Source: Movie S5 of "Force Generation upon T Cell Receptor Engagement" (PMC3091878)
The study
The authors bring single human primary CD4+ T cells into contact with a model antigen-presenting cell, a 2.8 µm antibody-coated bead, and test whether engaging surface receptors makes the T cell exert mechanical forces. Intracellular calcium is followed in parallel.

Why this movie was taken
It illustrates the force measurement. Top panel, brightfield: a T cell held by the left micropipette; on the right, a bead attached to a red blood cell held by a second pipette. The red blood cell acts as a spring: its shortening or lengthening reports force on the bead. The text cites this movie for anti-CD3 beads (T cell receptor complex); the caption does not name the coating. In this protocol the operator repositions the right pipette along its axis to keep the load on the bead near zero, so that pipette's movement is not caused by the cell. Bottom panel: fura-2 ratio (340/380 nm) in the T cell, in false colour; the ratio rises with calcium. No colour scale is printed. Frames every 4 s; scale bar 5 µm.

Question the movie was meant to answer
After contact, how do the T cell's shape, the bead's position and the red blood cell's length change over time, and does T cell calcium change?

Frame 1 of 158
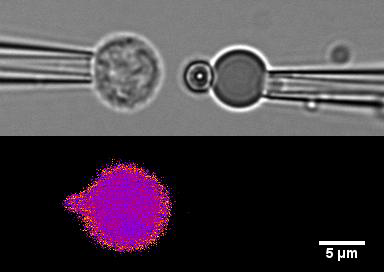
The T cell is at rest and not yet touching its target: about 2-3 µm of medium separates it from the bead. A primary CD4+ T cell normally reads peptide-MHC on an antigen-presenting cell through the T cell receptor and its CD3 chains. In T cells generally, CD3 engagement activates Lck and ZAP-70, then PLCγ1. The resulting IP3 releases calcium from the ER, and store depletion opens Orai channels that sustain the rise. The same signalling remodels cortical actin, which can push the membrane outward by polymerisation or pull with myosin II.

Here the bead, probably carrying anti-CD3, stands in for the presenting cell. The red blood cell behind it has no actomyosin machinery for pushing or pulling on this scale, so it acts as a passive spring: T cell pushing should shorten it and pulling should lengthen it.

For now the T cell is nearly spherical, with no protrusion toward the bead, as expected of a tense, unpolarised cortex; only a small tongue is drawn into the holding pipette by suction. The red blood cell is round and unloaded. The fura-2 ratio is fairly even through the cell body, consistent with resting calcium and serving as the baseline; the speckled rim is noise where dye signal is thin.

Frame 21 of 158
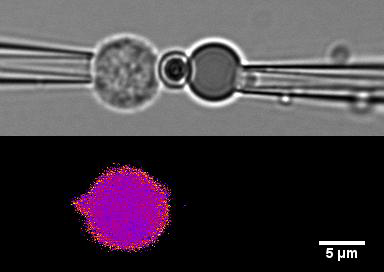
The T cell has met its target and, after a quiet latency of about 30 s, is just beginning to push. The operator's pipette, not the cell, brought the bead in: the gap closes by about frame 11-12, before any protrusion forms, and the pipette, red blood cell and bead advance together. The bead then rests against a still nearly spherical cell, making only a small contact. From about frame 19-20, with the right pipette standing still, the bead edges roughly 0.15 µm outward and the red blood cell shortens by about 0.1 µm. A stationary pipette cannot do this, so it is probably a first, faint push from the T cell; a local rise in actin polymerisation under the contact could drive it.

The fura-2 ratio through the cell body stays at baseline. If the bead carries anti-CD3, receptors are probably binding and early kinase signalling may be building, but neither is visible here. In T cells generally, a delay of seconds to tens of seconds before calcium rises is common.

The tongue in the holding pipette appears to shorten gradually, starting before contact, so the bead did not trigger it. The whole fura-2 outline shrinks slightly while the brightfield body does not, so fading of thin dye signal may explain this better than a change in suction.

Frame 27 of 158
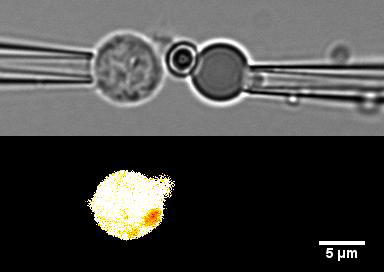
The T cell is now pushing its target away and changing shape before its calcium surges. Until frame 23 the right pipette stands still, yet the bead edges outward and the red blood cell stays slightly shortened: the T cell itself supplies this push. From about frame 23-24 it extends a thin, faint protrusion beside the bead, off the contact axis, and the fura-2 outline develops a matching corner. Local actin polymerisation is the likely driver. The bead slides over 1 µm toward the protrusion's side. The operator then backs the right pipette off by about 0.8 µm in frames 23-25; the bead moves out with it and the red blood cell regains its resting length, so the load is released. Most of the bead's nearly 1 µm outward step therefore coincides with the pipette's withdrawal and cannot all be credited to the cell.

After a slight rise in frames 25-26, calcium jumps cell-wide within 4 s, about 60 s after contact. ER release plus Orai entry would explain this speed. Pushing and protrusion therefore began without a detectable global calcium rise. One patch near the contact side stays lower, and it was already slightly low beforehand; dye trapped in an organelle is one possible reason.

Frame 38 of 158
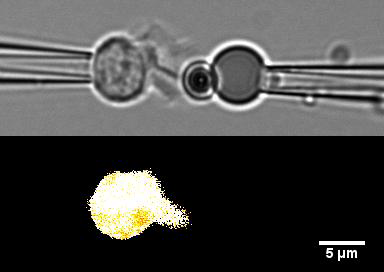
The T cell is now growing strongly toward its target, pouring cytoplasm into a broad, ruffled protrusion at the bead-facing pole. Over about 44 s the side projection spreads into thin, sheet-like folds that span a body-to-bead gap of roughly 4 µm, while the body narrows along the axis from about 7.5 to under 6 µm. Polymerising, probably Arp2/3-branched actin could drive the sheets, and relaxation of the cortex could help the body reshape.

The bead moves almost 2 µm outward, slowly at first. The right pipette withdraws in steps, and between them the bead keeps creeping out, up to nearly 0.2 µm in 4 s, while the red blood cell shortens slightly and bulges; it relaxes when the pipette next retreats. The T cell therefore pushes actively, and the operator only keeps the load small. The bead also swings over 2 µm sideways, mostly early, away from the first projection. The pipette makes no matching sideways move, so the cell probably shoved it.

Calcium stays high, including in the protrusion, and saturates the display around frames 33-36, hiding its peak. The low-ratio patch fades and shifts back with the body, favouring an internal structure over a contact signal.

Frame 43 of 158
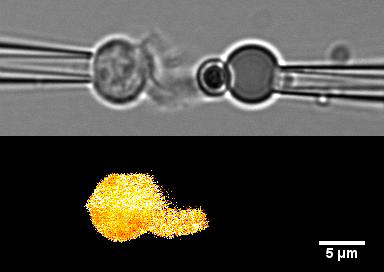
The T cell keeps lengthening its protrusion while its calcium comes down from the peak, so growth at this stage does not need calcium to stay maximal. In 20 s the dye-filled arm extends about 2 µm, changing from a tapered spike into a blunt column as wide as the bead. The body hardly narrows further, so continued actin polymerisation with cytoplasm flowing in is the likely source. Diffuse sheets persist beside the column.

The bead moves outward about 1.5 µm, near 0.08 µm/s and faster than before. The right pipette withdraws almost equally, but not in lockstep: in the pause between frames 39 and 40 the bead still advances over 0.1 µm, and the red blood cell stays a few tenths of a micrometre shorter, and slightly wider, than at rest. The arm is therefore pushing against a small load. Its tip slightly overlaps the bead's near side, perhaps early cupping, though blur could do this.

The ratio falls progressively through body and arm, mostly after frame 39. Pumping by PMCA and SERCA, with weaker release or entry, probably explains this. The protrusion shows no separate calcium hotspot.

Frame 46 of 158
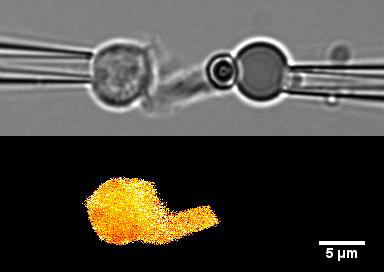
The T cell is consolidating its protrusion into a single slender arm as it keeps extending. In 12 s the arm's dye-filled tip advances about 1.2 µm while its shaft narrows from about 3 to a little over 2 µm, and the loose sheets on the opposite side fade. The body does not shrink further and even rounds slightly, so much of this lengthening could come from redistributing material already in the protrusion, with actin polymerisation still pushing the tip.

The bead moves outward about 1 µm, still near 0.08 µm/s. The right pipette withdraws by a similar total, but between frames 44 and 45 it stands still and the bead advances nearly 0.2 µm, slightly shortening the red blood cell. The arm is thus pushing the bead, with no sign of pulling. The arm tilts as the bead moves about 0.7 µm sideways without a matching pipette shift. This suggests the two are joined and the arm steers the bead, though recoil of the tilted red blood cell could contribute. The tip's overlap with the bead persists, but a cup is not resolved.

Calcium continues to fall clearly throughout the cell, mostly in the first 8 s, yet remains far above rest.

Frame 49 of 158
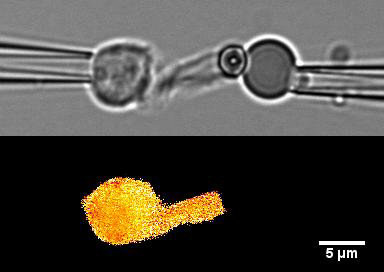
The T cell keeps extending its arm and now steers the bead more strongly sideways. In 12 s the arm lengthens by about 1 µm at similar width while its broad base and the loose sheets thin out and the body hardly changes. Material already in the protrusion is therefore probably feeding the shaft, with actin polymerisation still the likely driver.

The bead moves about 1 µm outward and 1 µm sideways, with the fastest sideways step in the last 4 s. During that step the pipette stands still, yet the bead also moves outward by 0.1 µm and swings around the red blood cell, away from the pipette's line. This weakens my earlier recoil explanation and shows a push by the attached arm. Over the interval the pipette withdraws about 0.85 µm, a little less than the bead moves, and the red blood cell remains slightly shorter and wider than at rest, as a small compressive load would leave it. Such a load could also make the bead slip sideways. No pulling is evident.

The dye-filled tip now overlaps the bead less, giving no support for progressive cupping. Calcium stays elevated on a near-plateau, with perhaps a slight further fall in the arm.

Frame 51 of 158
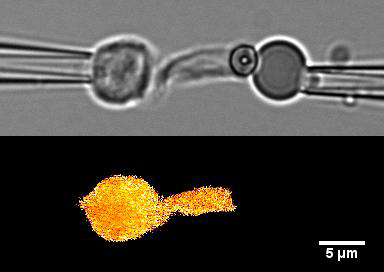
The T cell now extends its arm faster, straight along the pipette axis, while a neck forms where the arm leaves the body. In 8 s the bead moves outward about 1.2 µm, roughly 0.15 µm/s and nearly twice the earlier rate, and its sideways swing stops. The right pipette withdraws almost equally, but the red blood cell remains slightly shorter and wider than at rest. It is therefore lightly compressed, so the pipette is not stretching the arm: the T cell is pushing against a small load.

The dye-filled base thins from about 2.5 to 1.5 µm as it shifts toward the axis, while the outer arm keeps its width and turns parallel to the axis, leaving a bend near the base. The body loses its bead-side shoulder and rounds up, and the remaining sheets fade. Cortical tension, probably from actomyosin, could be rounding the body and drawing in the base while actin still drives the arm outward.

Calcium stays elevated, perhaps slightly lower in the body's bead-facing half.

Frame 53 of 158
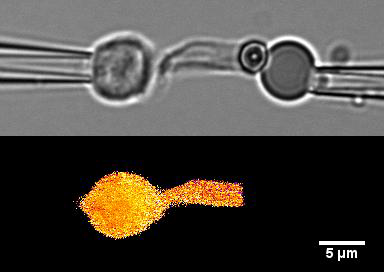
The T cell keeps extending its arm quickly and is evening it into a smoother tube. In 8 s the bead moves outward about 1.1 µm, near 0.13 µm/s. The right pipette withdraws almost as far, and the red blood cell stays lightly compressed, so the arm still pushes and no pulling is resolved. The neck I described does not tighten: its notch smooths into a short taper, while the thick middle of the arm slims slightly. Cytoplasm probably redistributes along the arm while actin continues to extend it.

The sideways swing resumes, mostly in the last 4 s, carrying the bead about 0.4 µm around the red blood cell. The T cell body shifts about 0.3 µm the same way while its holding pipette stays put, so the arm need not account for all the steering; body and arm may be realigning together.

Calcium stays elevated in the body, but the ratio drops further in the outer arm. Local extrusion by PMCA across its large surface relative to volume could do this, though weak dye signal adds noise there.

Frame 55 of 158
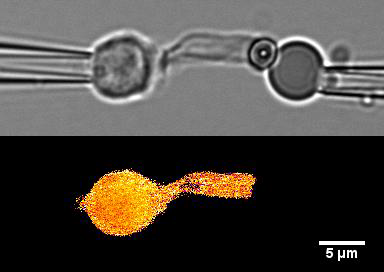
The T cell keeps extending its arm at nearly the same fast rate, mostly lengthening an existing tube. In 8 s the bead moves about 1 µm outward, near 0.13 µm/s, and the right pipette withdraws equally. The red blood cell's slight compression begins to ease, suggesting a weakening push, but it is not stretched and there is no sign of pulling.

The outer arm holds a width of about 2.7 µm while its base remains narrower and angled. A patch where base meets arm now has sparse dye signal, suggesting thin cytoplasm there, but it appears only in this frame and could be noise. The body hardly shrinks, so membrane folds and protrusion cytoplasm probably still supply the arm while actin drives it.

Bead and body again shift sideways together, by roughly 0.3 and 0.2 µm, supporting joint realignment rather than steering by the arm alone. Calcium stays elevated; the arm's ratio shows no further clear fall, so its decline has not continued.

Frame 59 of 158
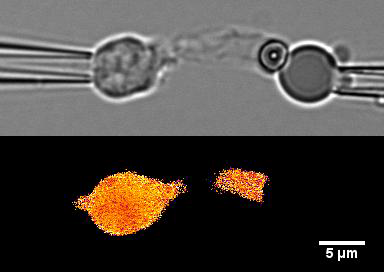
The T cell's arm is losing its continuous cytoplasmic core and has almost stopped extending by itself. The sparse patch I suspected might be noise was the start of this: it opens into a dye-poor gap about 3 µm long, while the bead-side segment shortens. Faint, wrinkled membrane still spans the gap, so the arm has probably thinned rather than broken. The body fills out into a cone toward the arm, suggesting that some cytoplasm drains back. Weaker actin support with actomyosin contraction could explain the collapse, though stretching or partial defocus could add to it.

The bead moves outward about 1.1 µm in 16 s, roughly half the earlier speed. It still creeps out about 0.1 µm while the right pipette pauses between frames 56 and 57. In the next two steps the pipette retreats by about 1.1 µm and the bead follows by only half of that. Overall the pipette withdraws about 1.5 µm, and the red blood cell passes from slightly compressed to slightly lengthened. The load therefore changes sign here, but because the operator's withdrawal produces it, it shows the arm holding the bead back rather than actively pulling.

Calcium falls slightly in the body yet stays elevated; the gap itself gives no usable ratio.

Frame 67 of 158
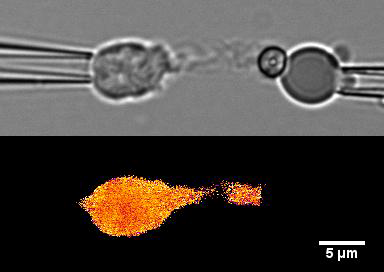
The T cell has stopped extending; it now holds its target under light tension while straightening and consolidating its arm, probably passing from pushing toward pulling. The right pipette takes a last step back of about 0.3 µm at frames 60-61 and the bead follows only about half as far, so the red blood cell is left slightly longer and thinner than at rest. With the pipette then still, this stretch persists, and from frame 62 the bead drifts back about 0.3 µm. It also swings over 0.4 µm toward the pipette axis, mostly after frame 64. That swing accounts for part of the return; the rest suggests a little further lengthening, although the bead's change of focus limits confidence.

The body narrows and bulges toward the bead, its cytoplasmic cone advancing about 1.7 µm. The bead-side segment shortens from about 6 to 4 µm, and sparse dye signal now bridges the gap, confirming that the arm thinned rather than broke. Cytoplasm is therefore now re-entering the arm's base, reversing the earlier drainage. Actomyosin contraction along the arm could draw body and bead together.

Calcium dips cell-wide at about frame 61, recovers by frame 65-66 and eases again by 67. This small swing exceeds the resting scatter, but calcium stays well above rest throughout.

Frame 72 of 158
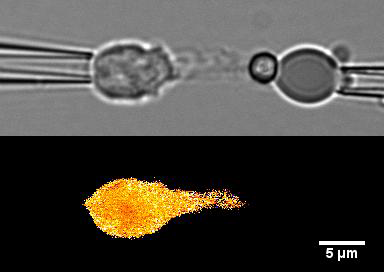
The T cell is now clearly pulling on its target. Over 20 s it draws the bead about 1 µm toward its body, at a fairly steady 0.05 µm/s, while the right pipette stays still. The red blood cell stretches by roughly 0.7 µm into an oval. The bead also swings about 0.6 µm toward the pipette axis, as expected under tension, but this swing cannot account for the stretch. This confirms the earlier hint of tension and rules out operator withdrawal as the current cause.

The dye-poor gap closes within 4-8 s as the arm shortens and its base broadens slightly. Cytoplasm is therefore continuous again, although the bead-side segment tapers and its dye-filled end retreats just short of the bead; thin membrane and cortex probably carry the load. Myosin II contraction or retrograde actin flow could generate it.

The calcium ratio climbs modestly through body and arm, mostly from frame 69-70, after pulling began. Renewed Orai entry or tension-enhanced receptor signalling could explain this, but timing alone does not establish cause.

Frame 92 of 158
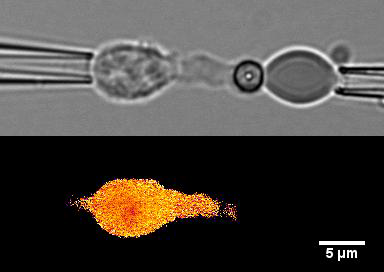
The T cell keeps pulling and works against a rising load: it draws the bead another 1.7 µm or so toward its body while the right pipette stays nearly still. The red blood cell stretches by over 1 µm into a lemon shape, and its tongue is largely drawn out of that pipette. About 1 µm of the bead's movement comes by frame 79, as it swings onto the axis. The bead then nearly stalls until frame 85, with the stretch maintained, before creeping inward again, so the cell holds tension as well as generating it. Myosin II contraction or retrograde actin flow remains likely.

The arm shortens, and after a brief taper its dye-filled part refills into a smoother, thicker column reaching almost to the bead. Compacted membrane and returning cytoplasm could both contribute.

Calcium swings up and down cell-wide, with dips near frames 77 and 82 and high points near 79 and 88, then eases by 92, without falling to baseline. These swings last several frames and far exceed the scatter seen at rest, so they are probably real small oscillations, as store release and refilling or intermittent receptor signalling could produce. They do not follow the steadily rising tension, which weakens a simple tension-calcium link.

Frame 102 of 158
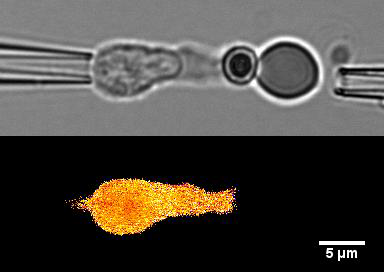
The T cell has pulled hard enough to end the force measurement: the stretched red blood cell slips out of its pipette around frame 96-97. That pipette stays nearly still, so the cell's pull probably overcame the suction hold, although weaker suction could contribute. Freed of axial tension, the red blood cell recoils from about 8 to 6.6 µm long, confirming that it was elastically loaded. It no longer reports force.

The T cell keeps reeling in its target. The bead moves about 1 µm inward, mostly after frame 95, at roughly 0.03-0.04 µm/s and without a sudden snap, as continued actomyosin shortening or retrograde flow would produce. The bead also tilts out of focus and shifts about 1.2 µm sideways, since only the arm now anchors it.

Dye-filled cytoplasm reaches the bead by frame 97-100, forming a blunt, slightly flared end; cupping remains unresolved. Granular, organelle-rich contents advance into the arm's base. Calcium rises slightly from frame 95, before visible release, then eases, so release does not clearly change it.

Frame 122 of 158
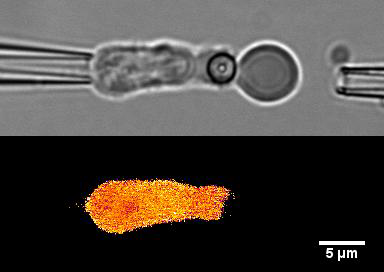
The T cell keeps retracting its arm and spreads cytoplasm around its target. Over 80 s it draws the bead about 2 µm inward, more slowly until about frame 109 (0.02 µm/s) and then at about 0.03 µm/s. The free red blood cell trails behind and quickly loses its angular pipette-facing end. With no spring attached, this shows shortening but no measurable force; actomyosin contraction or retrograde flow remains likely.

The granular body contents advance about 1.4 µm, cutting their distance from the bead from roughly 4.5 to 1.5 µm. Body and arm merge into a thick column, whose dye-filled end widens from about 2.4 to 3.6 µm, wider than the bead. Its margin advances from short of the bead's midline to the midline, and on one side about 0.5 µm beyond it by frames 119-122, with membrane visible along both flanks. This is a partial, lopsided cup; closure is not seen. Actin polymerisation at the lip probably drives it. The rear tongue largely withdraws, so it could contribute some material.

Calcium fluctuates, then eases by frames 119-122, more at the rear and bead-facing end, while remaining elevated. Retraction and spreading therefore continue without a new calcium surge.

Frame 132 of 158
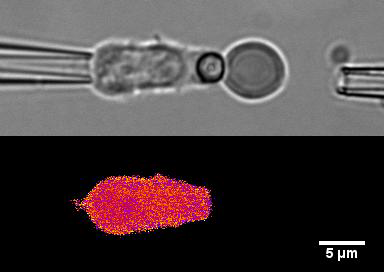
The T cell keeps reeling in its target while its calcium falls to the lowest level since the initial surge. The bead moves about 1.1 µm inward in 40 s, slowly until frame 127 (near 0.015 µm/s) and then at about 0.04 µm/s, with the free red blood cell trailing. The ratio drifts down at first, lower at the rear and bead-facing end, then drops cell-wide, mostly from frame 126 to 129. Faster retraction during this drop shows that shortening does not need calcium to stay high. Reduced Orai entry or receptor signalling, with continued PMCA and SERCA pumping, could explain the fall; the ratio nevertheless settles above its resting level, so signalling has weakened rather than clearly stopped.

The shortening is now largely in the body: its granular front retreats about 1 µm with the bead, and the waist fills into a smooth taper, as cortical actomyosin contraction would produce. A small bump appears on its flank, perhaps a bleb or ruffle. The longer dye-filled lip beside the bead recedes to about the bead's midline, so the partial cup has drawn back rather than closed.

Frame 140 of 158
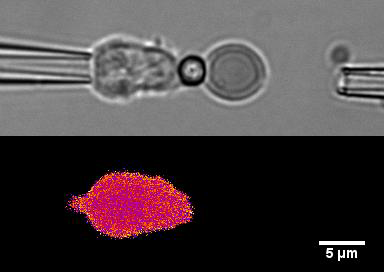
The T cell has almost fully retracted its arm and is returning to a compact shape, bringing its target up against the body. It draws the bead about 2 µm inward in 32 s, near 0.07 µm/s at first and then 0.05 µm/s, its fastest sustained retraction so far. The untethered red blood cell follows, offering little resistance, so this speed cannot be read as greater force.

The clear zone between granular body and bead shrinks from about 1.3 µm to almost nothing, while the body widens from about 6.5 to over 7 µm. Actomyosin contraction with recovering cortical tension could produce this rounding. The rear tongue thickens and lengthens, so some displaced cytoplasm probably enters the holding pipette. Dye still overlaps the bead's near half, but the bead-facing end narrows, so engulfment is not advancing.

Calcium drifts slightly lower, chiefly in the body's centre, with no new surge. Retraction therefore continues as calcium declines, as before.

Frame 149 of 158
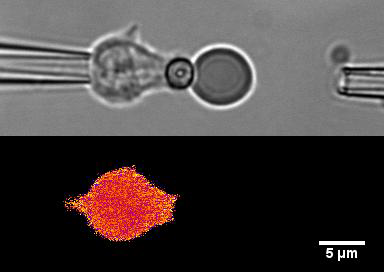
The T cell is rounding up while it keeps reeling in its target, and late in the interval its calcium rises again. The bead moves about 1.4 µm inward in 36 s, fairly steadily near 0.04 µm/s, with the free red blood cell following. The body widens from about 7 to 8 µm as its blunt front narrows into a tapered cone still joined to the bead, so the retraction is feeding a rounder body. Cortical tension, probably from actomyosin, could do this. Dye overlaps the bead less, so engulfment is still not advancing.

On the bead-side flank, ruffles appear farther back, and from about frame 145 a pointed, fin-like protrusion grows to over 1 µm. Some actin polymerisation therefore probably continues away from the contact.

Calcium stays low until frame 147, then rises cell-wide by 149. Receptor signalling or store-operated entry has probably picked up again, so the earlier decline was not a final shutdown. Retraction was already under way and shows no matching acceleration.

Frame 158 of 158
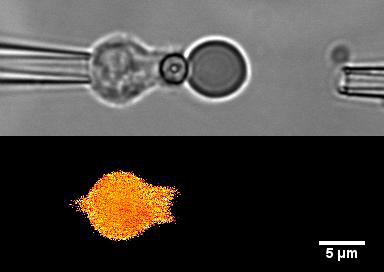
The T cell again starts to wrap its target while its retraction slows and calcium rises. The bead moves only about 0.6 µm inward in 36 s, near 0.02 µm/s or half the previous rate, and almost stops in the last 16 s, with the free red blood cell following. From about frame 153, two dye-filled lips grow along opposite sides of the bead. By the end one reaches about its midline and the other nearly does, widening the contact end from roughly 2.5 to 4 µm, and faint membrane flanks the bead. This is a second partial cup, more two-sided than the lopsided one seen during the earlier retraction but not deeper; complete closure is not seen. Actin polymerisation at the rim probably drives it.

The flank fin shrinks and disappears by about frame 154-155, so protrusion now concentrates at the contact, while the body stays round. Calcium rises cell-wide by frame 151, dips slightly, then rises further by 157-158. Renewed receptor signalling or Orai entry could explain this. The calcium rise precedes the clear lips, but timing alone does not establish cause.

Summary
On meeting a bead that probably engages CD3, the T cell first pushes out an arm, then pulls its target back, as actin growth followed by actomyosin contraction or retrograde flow could produce. The operator brings the bead into contact at about 40-44 s. A faint push against the still pipette begins near 75-80 s, a thin protrusion near 90 s, and calcium jumps cell-wide at about 104 s. Ruffled sheets then condense into an arm, and by 232 s the bead is roughly 11 µm from the body. Extension dies out between about 224 and 244 s, as the arm's cytoplasmic core thins. Pulling is clear by 284 s: the red blood cell stretches while its pipette stays still. It slips free at about 380-384 s, ending force measurement, yet the T cell keeps retracting the bead, slowing only late. After the surge calcium never returns to its resting ratio. It shows small swings during the switch to pulling and the pull itself, falls to its lowest post-surge levels between about 510 and 585 s, then rises again. Dye-filled lips wrap the bead partly twice: around 450-500 s, then receding, and again from about 608 s.

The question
The movie answers this well for the sequence, less so for the size of the forces. The T cell changes from a sphere to a body with a long arm (frames 23-59), then shortens, rounds up and partly cups the bead (frames 67-158). The bead moves outward until about frame 62, then returns about 11 µm. Outward movement is a real push: whenever the pipette pauses between frames 19 and 57 the bead still advances, by about 0.1 µm per 4 s on average, and the red blood cell shortens slightly and bulges until the operator backs off. These length changes are only a few tenths of a micrometre, so the pushing force stays small and is not quantified here. Around frames 58-61 pipette withdrawal outpaces the bead and the load changes sign. Lengthening in frames 67-95, with the pipette nearly still, shows pulling directly, until release. Calcium clearly rises (frames 26-27) and fluctuates afterwards, but without a printed scale its concentration is unknown. One cell, without a control bead, cannot establish receptor specificity.

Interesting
1. The T cell starts pushing and protruding 12-28 s before its calcium surge. The same order appears in two other anti-CD3 movies of the study, with a fixed and a moving probe. Early receptor signalling might drive actin without a global rise. I am fairly sure of the order, but local signals could be missed. Buffering calcium with BAPTA or blocking Orai, with faster imaging, would test it.

2. The arm's dye-filled core thins and opens a gap (frames 55-59) as the push fades, then refills as pulling begins (frames 67-72). A cytoskeletal change might weaken the shaft and allow contraction. However, another anti-CD3 cell of the study opens a similar gap and refills it while still extending, so a gap alone does not predict pulling. In a LifeAct cell of the study the actin label concentrates in the growing arm, especially toward its base, which supports actin as the structural element. Labelled actin, myosin II and membrane together, with myosin or Arp2/3 inhibition, would help.

3. Retraction is fastest while calcium is low (frames 132-140). Late calcium rise precedes the second set of cup lips (frames 147-158), but the first partial cup formed and drew back without a surge. Shortening may not need high calcium, and cupping need not follow a rise. Confidence is good for the timing, low for cause. Clamping or uncaging calcium during each phase could test this.

